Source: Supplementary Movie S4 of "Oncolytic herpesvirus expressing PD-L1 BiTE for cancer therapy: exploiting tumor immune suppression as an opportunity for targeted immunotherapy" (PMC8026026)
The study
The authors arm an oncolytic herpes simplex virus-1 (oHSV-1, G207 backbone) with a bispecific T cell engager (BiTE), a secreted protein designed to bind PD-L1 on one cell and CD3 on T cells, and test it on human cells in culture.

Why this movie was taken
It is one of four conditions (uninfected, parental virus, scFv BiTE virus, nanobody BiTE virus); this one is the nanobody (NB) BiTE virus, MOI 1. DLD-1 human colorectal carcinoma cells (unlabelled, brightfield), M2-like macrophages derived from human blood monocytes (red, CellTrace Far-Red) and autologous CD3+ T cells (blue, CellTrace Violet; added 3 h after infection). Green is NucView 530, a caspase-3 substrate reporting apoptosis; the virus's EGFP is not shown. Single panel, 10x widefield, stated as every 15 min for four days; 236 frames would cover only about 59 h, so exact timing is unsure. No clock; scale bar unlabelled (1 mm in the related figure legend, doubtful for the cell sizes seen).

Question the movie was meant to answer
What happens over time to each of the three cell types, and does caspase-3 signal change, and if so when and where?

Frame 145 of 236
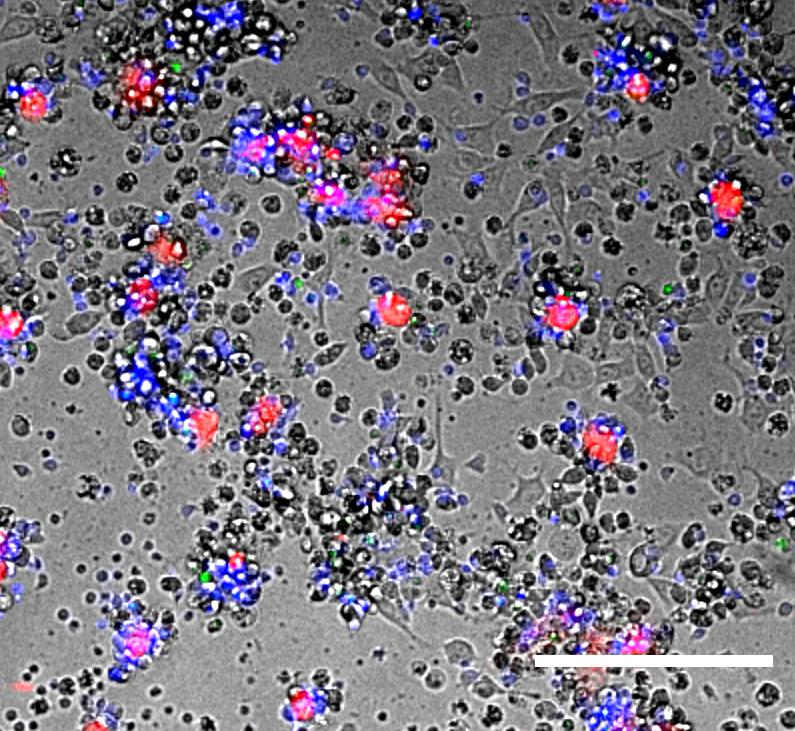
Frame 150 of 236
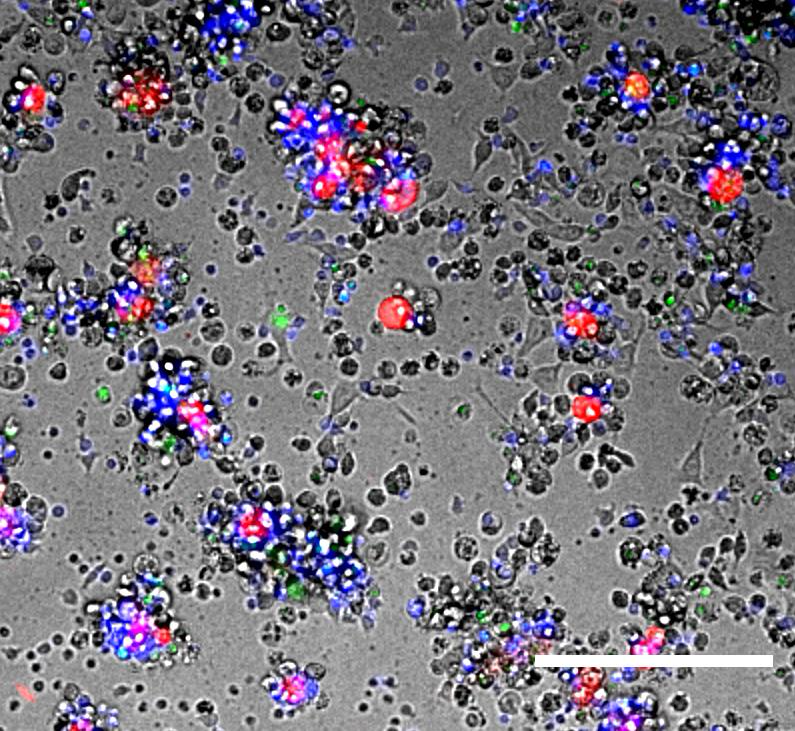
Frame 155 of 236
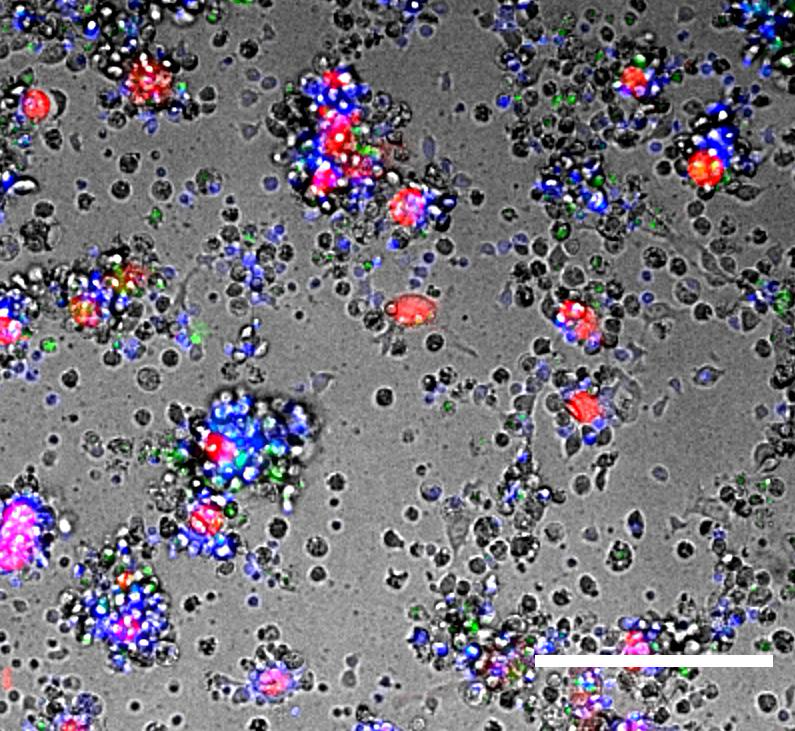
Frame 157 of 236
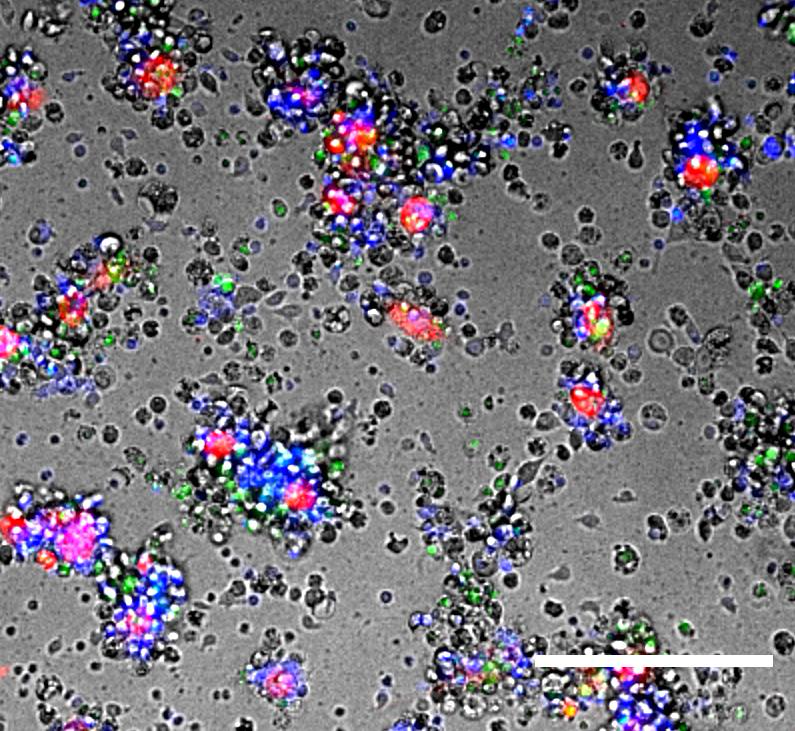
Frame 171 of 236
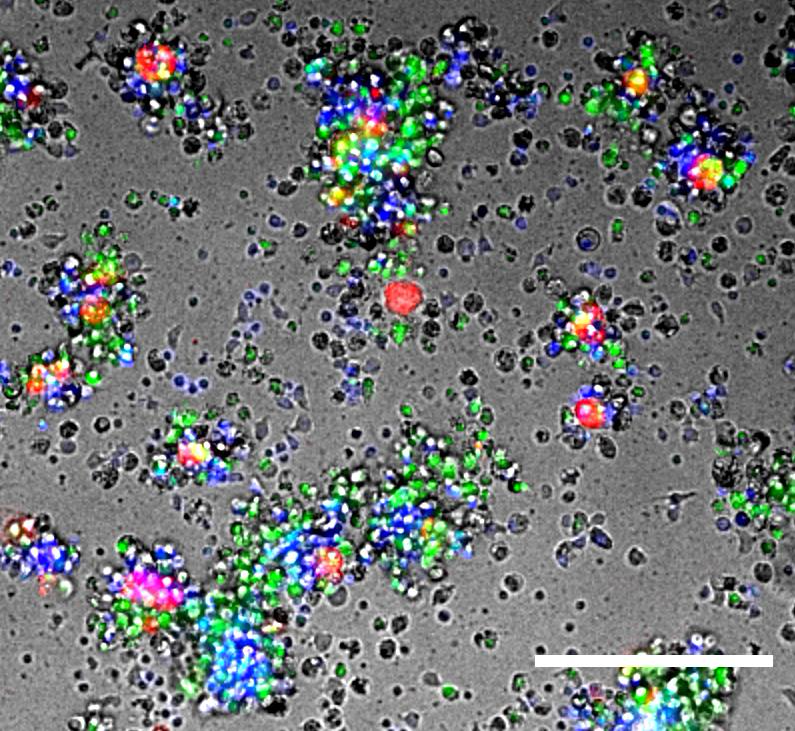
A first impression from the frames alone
Separate aggregates switch on caspase-3 almost together after more than a day of T cell contact. Seen: at 145–150 NucView is sparse, and between 157 and 180 it surges in aggregates that are not joined and differ in size and T cell contact history. Contacts began far earlier, about 26–65. If each contact had its own killing clock, onset should be staggered. Inference: a field-wide trigger may set the time, such as BiTE passing a threshold, interferon-gamma or TNF, loss of a viral brake on apoptosis, or exhaustion of the medium. HSV-1 proteins that restrain apoptosis are established knowledge; their role here is not tested. The parental movie lacks a comparable surge, which argues against medium exhaustion or virus alone.

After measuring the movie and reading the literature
Separate cell clumps start dying at similar times
In one movie, seven of seven followed clumps of tumour cells, macrophages and T cells began to show a cell-death dye within nine frames of each other, as a gradual rise rather than a switch; why is untested, and a control virus without the T cell engager also rose, but about ten times less and some 20 frames later by counted dying cells.

The tests that would identify a field-wide trigger (timed BiTE and cytokine levels, supernatant transfer, purified BiTE) cannot be run on these movies. What can be judged is timing.

Seen: in the nanobody-BiTE movie, seven of seven distinguishable aggregates passed 5% green between frames 151 and 160, and sixteen of sixteen tiles passed 1% between 146 and 160. It is not a switch. Isolated green spots appear from about frame 115, reaching 21 by frame 140 and 246 by 165, and the half-rise of the aggregates is spread over 168-181.

Is nine frames surprising? Independent cells drawn from the field-wide curve give a spread of 9-12 frames for aggregates of 30-60 cells. Aggregates therefore need not signal to one another. The draw assumes a shared curve, so it cannot say what makes it, and the observed half-rise is more scattered than drawn, so local influences act too.

The controls cut both ways. The scFv-BiTE movie repeats the surge, somewhat earlier, with looser synchrony (tiles 139-248). The parental movie does rise, contrary to a flat reading of the first note, and its half-time overlaps the nanobody movie's when each is normalised to its own plateau (168-180 against 163-178). But its plateau is a tenth as large, and by counted spots it is later: fifty spots at frame 166 against 147 and 142. A weaker process with the same clock and a BiTE that also advances the clock would both look like this. A fall in background during the parental rise is not the cause. Uninfected cells stay dark.

Infection differs as well. Supplementary Figure 14A shows fewer GFP-positive cells with parental virus than with either BiTE virus, most with scFv, which fits infection as part of the timer but confounds the comparison. The same figure shows parental virus also depletes live tumour cells to about a tenth, so weak caspase signal there is not survival.

Contact history did not significantly predict onset in the nanobody movie (rho -0.33, p=0.21); T-cell-rich tiles lit earlier in the scFv movie. Accumulated hits and cytokine spread both remain possible. Which cells are green is unresolved.

I favour an infection- or age-linked death risk strengthened by the BiTE, at about 45%, with accumulating BiTE or cytokines at 30%. The paper shows the endpoints (Figure 6D) but I found no caspase timing. The nearest experiment I opened, an adenovirus BiTE time-lapse, has the same outcome; only the per-aggregate timing is added here. One field per condition, composite colours and an uncertain clock keep this modest.

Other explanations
1. BiTE, IFN-gamma or TNF accumulating to an effective level: about 30% as main timer. For: both BiTE movies exceed parental 6-10 fold and lead it by 9-24 frames in spot count; Supplementary Figure 11D shows BiTE activity in DLD-1+M2 supernatants at 1:50-1:100; distant bispecific killing through IFN-gamma and TNF is published (PMC11967296). Against: parental rises without BiTE; nothing was measured over time; T cells cluster on macrophages long before, so some BiTE is probably present early (inference).
2. Contact clocks or accumulated sublethal hits: about 12%. For: scFv T-cell-rich tiles earlier; staggered half-rise; PMC8410835. Against: NB correlation not significant; published contact-to-death lag 1.8 +/- 1.5 h.
3. Medium exhaustion or acidification alone: about 8%. For: late timing. Against: uninfected stays dark, though its metabolism may differ.
4. Imaging or clumping artefact for the timing: about 5%. For: jitter and background changes around 128-180 in several movies. Against: relighting test, dark uninfected movie.
Separate question, unresolved: which cells are green. 30-44% of green lies near blue (chance 4-25%), about 16% near red, so dying T cells are possible; but live CD3+ counts are about 5-6 fold higher with BiTE viruses (Supplementary Figures 13B, 14B).

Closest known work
Nearest opened: PMC5538299 (by keyword): EnAd-EpCAM BiTE, caspase 3/7 dye, labelled T cells, 15 min frames; strong apoptosis with BiTE virus, not parental. Same design and main outcome; differs in virus, target and fibroblasts instead of macrophages. Left as new: only the per-aggregate onset measurement and the comparison with parental timing.
PMC11967296 (opened): distant bispecific bystander killing by IFN-gamma/TNF; no virus.
PMC8410835 (opened): additive sublethal T cell hits; no virus or BiTE.
PMC10070401 (opened): HSV-1 activates caspase-8 and -3; no T cells.
PMC6873687 (opened by keyword, no match). Abstracts only: PMC3185536, PMC5570333, PMC7386628.

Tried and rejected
Step at 145: none. Background fall as cause of the parental rise: rejected by relighting. Threshold choice: NB stable at 20/40/80; scFv baseline too noisy at 20. Coordinated switching between aggregates: not needed. Contact history: not significant in NB, weak proxy. My first conclusion that parental and NB simply share a time: narrowed, because it holds only after normalising to each plateau. Bare-area texture measure: barely changed where clearing is visible, discarded. Not runnable here: timed BiTE or cytokine levels, supernatant transfer, purified BiTE, control-BiTE movie, per-cell infection.

